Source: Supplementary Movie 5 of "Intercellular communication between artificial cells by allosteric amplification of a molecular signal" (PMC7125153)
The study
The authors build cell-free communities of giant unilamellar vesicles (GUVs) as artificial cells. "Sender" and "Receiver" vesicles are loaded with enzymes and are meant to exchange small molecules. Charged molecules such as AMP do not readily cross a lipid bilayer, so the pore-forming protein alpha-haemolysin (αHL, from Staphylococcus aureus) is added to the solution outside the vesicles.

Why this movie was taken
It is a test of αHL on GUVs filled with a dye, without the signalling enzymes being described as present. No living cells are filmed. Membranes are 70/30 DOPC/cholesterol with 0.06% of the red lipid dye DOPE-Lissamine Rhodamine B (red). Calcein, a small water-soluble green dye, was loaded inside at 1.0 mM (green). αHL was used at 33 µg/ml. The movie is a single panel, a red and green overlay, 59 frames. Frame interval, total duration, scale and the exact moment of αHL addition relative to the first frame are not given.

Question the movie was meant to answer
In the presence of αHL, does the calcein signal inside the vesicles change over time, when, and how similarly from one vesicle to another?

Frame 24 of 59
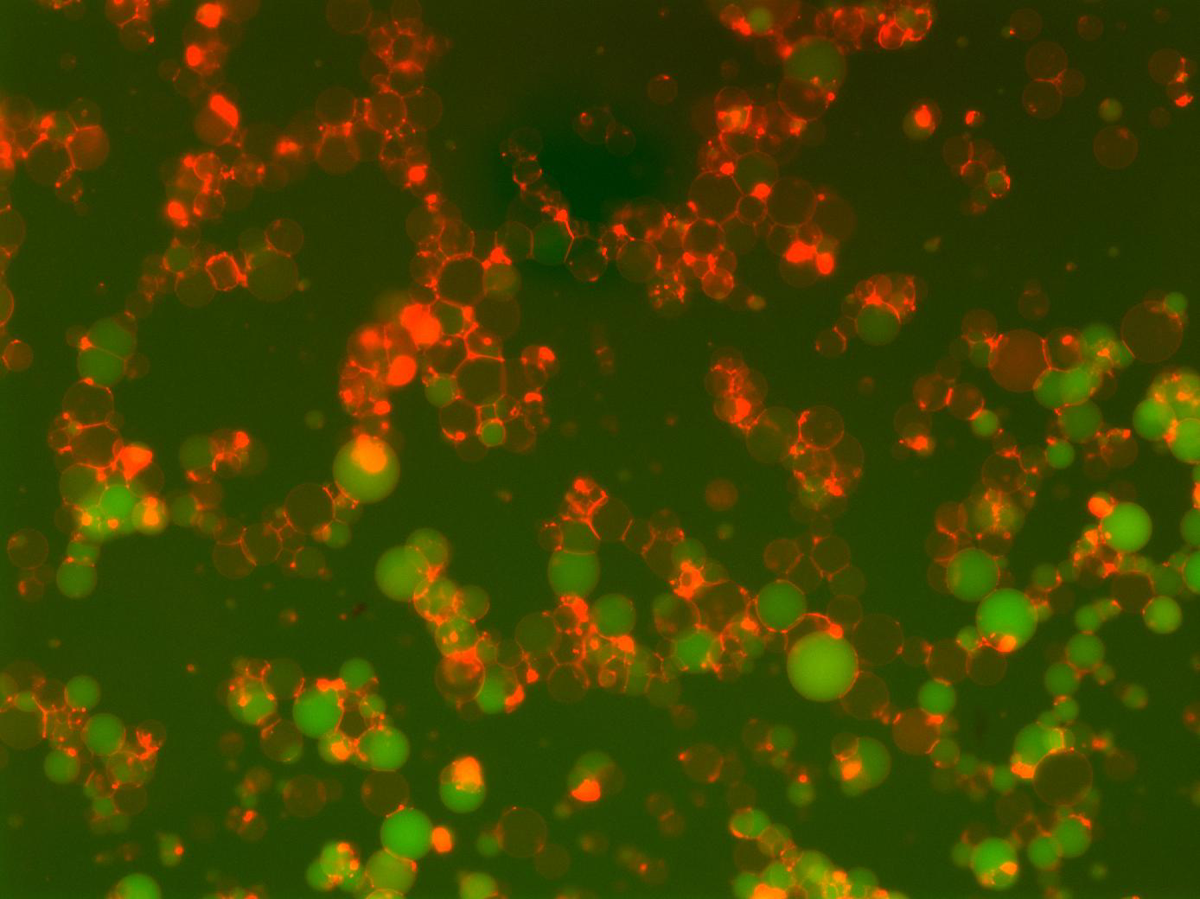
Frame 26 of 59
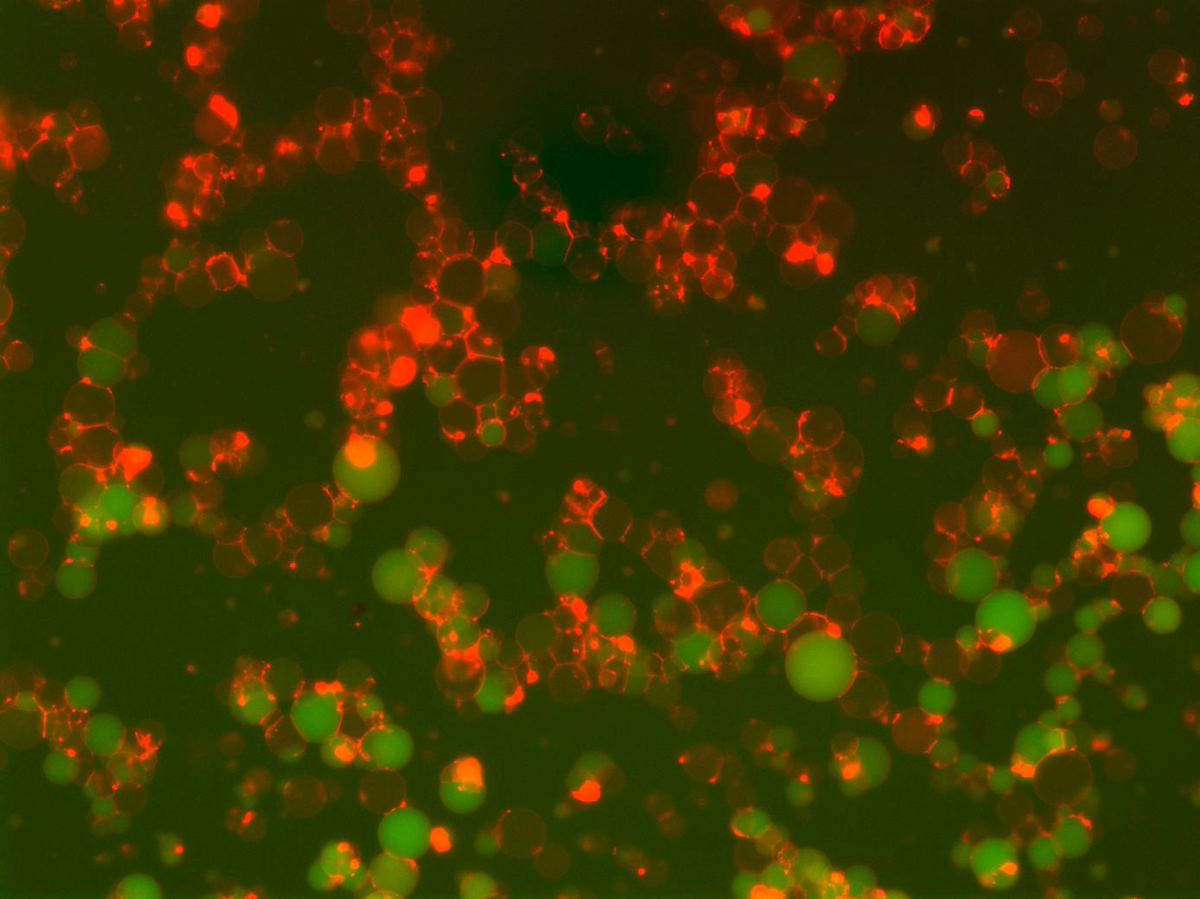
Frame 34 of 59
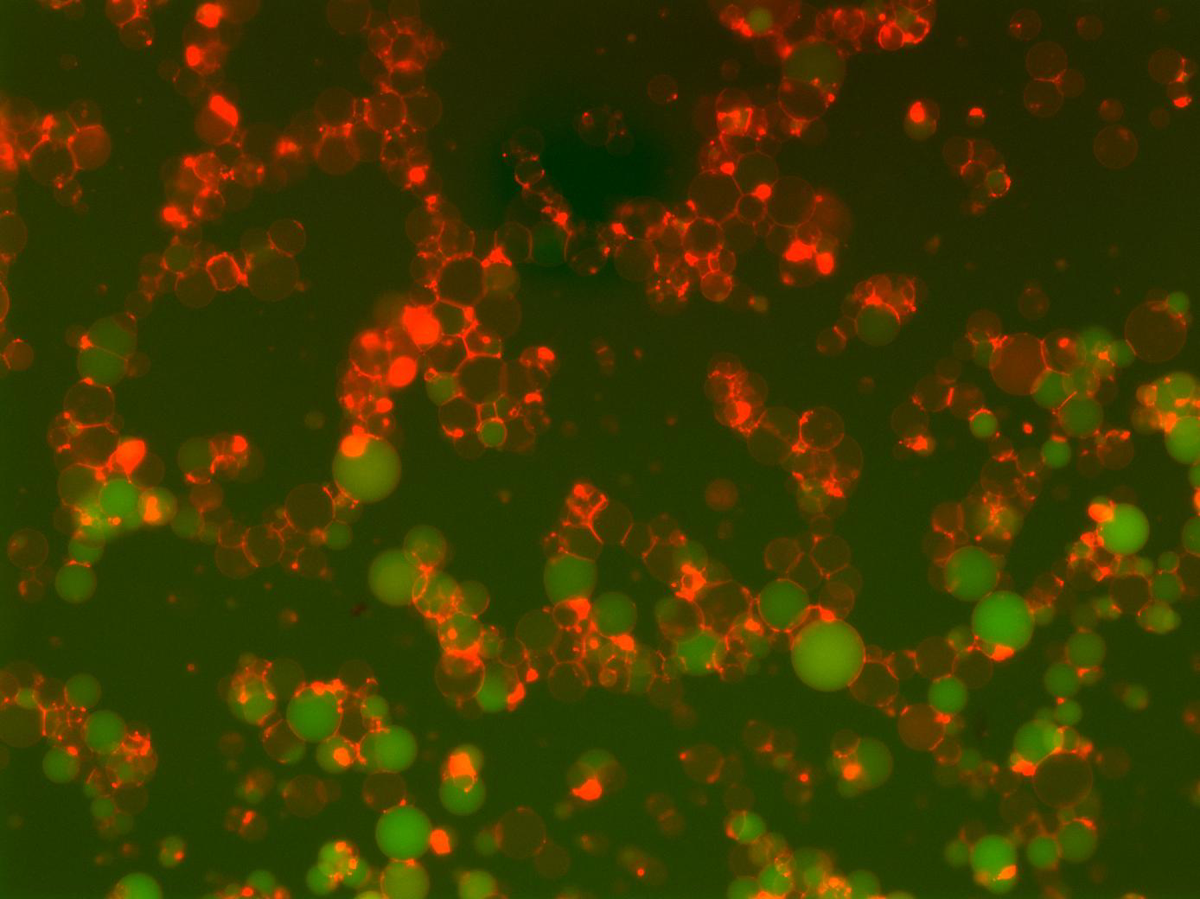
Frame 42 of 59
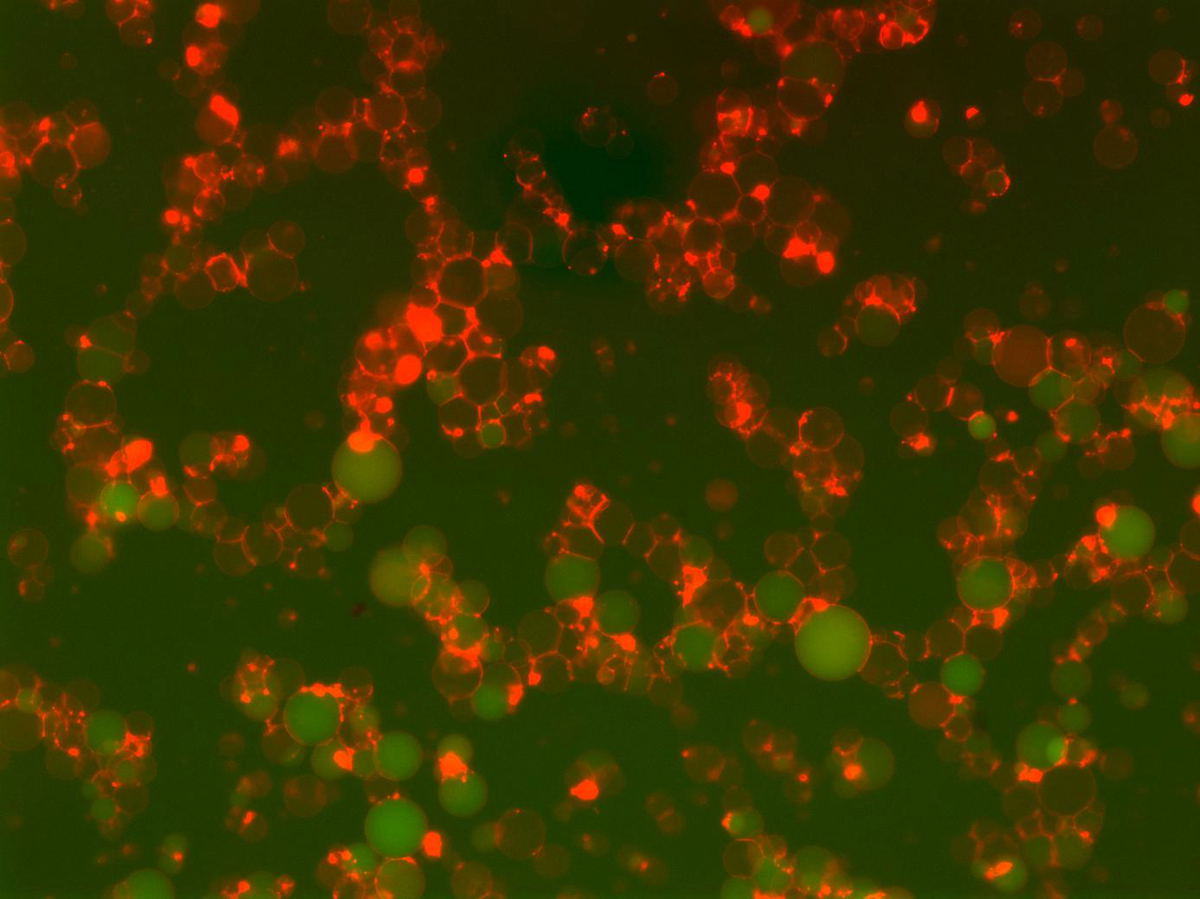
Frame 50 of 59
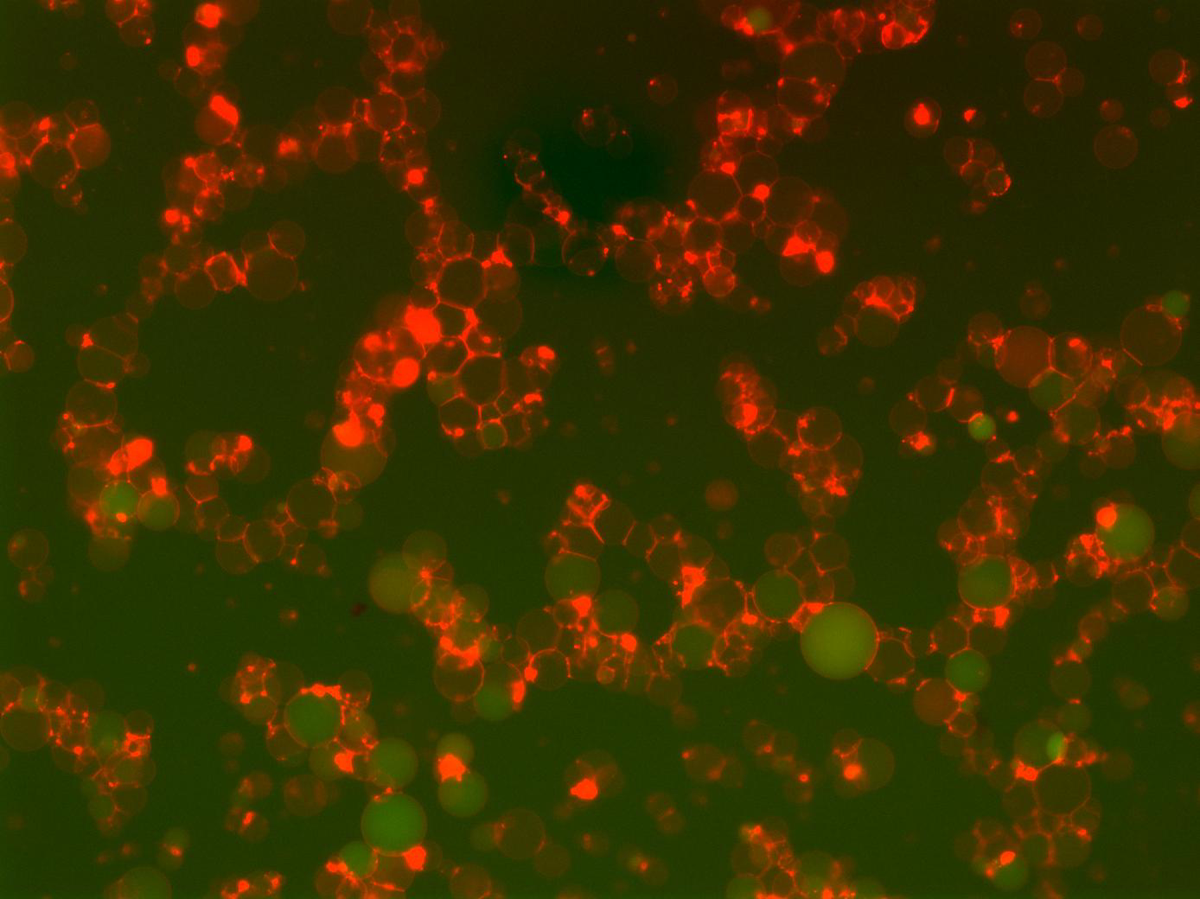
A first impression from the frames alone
Late leakage begins about when swelling slows, as expected if stretched membranes open. Frames and earlier notes: filled vesicles widen for most of the movie while their whole-lumen calcein signal hardly falls. From about frame 37 that signal falls in most of them, and after about frame 42 they widen little further. Established: stretched bilayers open tension pores, and pores that pass small solutes relieve osmotic swelling. Inference: a spare-membrane store may run out at this point, so that tension rises and lets dye and osmolyte escape. The late fade would then be a second, mechanically driven leak rather than ordinary αHL draining. Bleaching alone would not be expected to start late or to coincide with an end of swelling.

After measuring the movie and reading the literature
Late dye leak starts together, regardless of swelling
In one movie of toxin-treated artificial cells, most of the measured vesicles that kept their dye for about 90 minutes began leaking faster at nearly the same time, whether they had swollen, had stopped swelling or were only starting to swell, so over-stretching is unlikely to be the common trigger.

The cause of the late leak cannot be settled here: there is no αHL-free field, unexposed field or trapped large dye. What can be tested is whether leak begins when each vesicle stops swelling. It does not.

Seen. Many vesicles swell: 24 of 28 selected dye-keepers end more than 8% wider, the largest growing from 29 to 39.5 px in radius. Profiles of most vesicles checked stay spherical. Central signal dims, but median total dye holds at 0.93 by frame 36, then falls to 0.25 at frame 59.

The fall starts together. A clear break lies at frames 31–38 in 20 of 28 vesicles, with 4 clear breaks elsewhere. In a wider automatic set of 100, 46 break in that window, 22 clear ones do not and 32 have no clear break; 90 lose over 30% of remaining dye between about frames 30 and 50. Without the area correction the count is 16 of 28, so the synchrony is partly sensitive to method.

Swelling arrest is not the cue. It falls within three frames of leak onset in 2 of 22 vesicles, before in 4 and after in 16; rho is -0.06 against about 0.71 in coupled synthetic data. Onset is in the window in 2 of 4 non-swellers, 4 of 5 early-arrested and 4 of 5 late swellers. These groups are small. Prior stretch does not predict leak rate (rho -0.08).

Simple bleaching is unlikely: one of 28 keeps 0.91 of its dye and 8 of 100 keep over 0.8. Across 220 vesicles, release has two waves, the second about 100 min in if frames are 3 min apart.

Inferred. Small sugars crossing αHL at different speeds could swell the vesicles while calcein leaves more slowly, as in nystatin-treated vesicles; sugars for the calcein vesicles were not found stated. A shared permeability rise would explain the joint onset. Against a simple version, faster swelling after onset is only a trend (18 of 28, p=0.07) and leak rate is lower where swelling is greater (rho -0.45). Light damage or handling remain open; local motion rises at frames 33–38.

The paper plots 20 raw traces from this recording as heterogeneous; I found no mention of swelling or a second wave. Dye leakage through αHL is known. New is only the shared, swelling-independent late onset, in one field; other movies cannot test it.

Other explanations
(a) Tension pores after spare membrane runs out (first reader), about 10%. For: arrest follows onset in 16 of 22, as it would if leak relieved swelling; median arrest lags by about 10 frames. Against: ±3-frame coincidence in only 2 of 22; onset also at f31–38 in 2 of 4 non-swellers and 4 of 5 long-arrested vesicles; post-onset rate unrelated to strain at f36 (rho -0.08). Subgroups are small, and bursts shorter than 3 min would be missed, so it is disfavoured as the common trigger, not excluded in single vesicles.
(b) Cumulative light damage to lipids with a lag, about 20%. For: same field, shared onset, no clear front. Against: vesicle 50 keeps 0.91 (1 of 28) and 8 of 100 keep >0.8, though these could be multilamellar. Untested.
(c) Simple bleaching or display change, about 4%. Against: the retaining vesicles; 18 of the 20 abrupt losses listed fall at f25–38 and are vesicle-specific.
(d) Change of frame interval, about 5%. Against: Supplementary Fig. 14 peaks and troughs match the movie's flicker at 3 min per frame, and many vesicles had no earlier leak to speed up. The plotted axis may be nominal.
(e) Handling or a second dose, about 6%. For: local motion and decorrelation rise at f33–38. Against: no stage jolt.

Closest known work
Nearest opened: PMC5082891 (passages). Nystatin size-discriminating pores, glucose outside and sucrose inside, make giant vesicles swell and open tension pores. Same: size-selective pores with unequal sugars. Differs: other pore, no calcein, tension pores form.
PMC4197780 (passages): swell–burst cycles with partial solute loss; the proposed tension mechanism. Differs: no αHL, cyclic bursts.
PMC10068607 (passages): carboxyfluorescein leakage through αHL in a gel-trapped pseudo-vesicle, imaged every 4 min for 2 h with no-pore controls. Same: small dye leaving through αHL. Differs: oil-capped single vesicle; no swelling or late joint onset in the passages read.
PMC9364335 (passages): GUV dye leakage, no αHL passage found.
PMC10859933, PMC9040846, PMC8121316: abstracts only.
Left as new: only the shared late onset uncoupled from per-vesicle swelling, in one field. Search was limited.

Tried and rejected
Flattening on glass: rejected for the vesicles checked (10 intact or swelling ones with profiles; some early blur and noisy late profiles). Spreading front for the late wave: no clear x or y dependence of breaks or abrupt losses; whole-population half-loss is later lower in the field (rho 0.25, p=0.0002), so position matters for the population, mainly the first wave (late wave alone rho 0.19, p=0.07). Membrane supply from red signal x area: inconclusive because red is clipped and mixed with neighbours. First motion measurement failed, rerun in a check. Vesicles 5 and 63 were dropped from the set of 28 for tracking jumps; vesicle 13 has a distorted break but was kept.

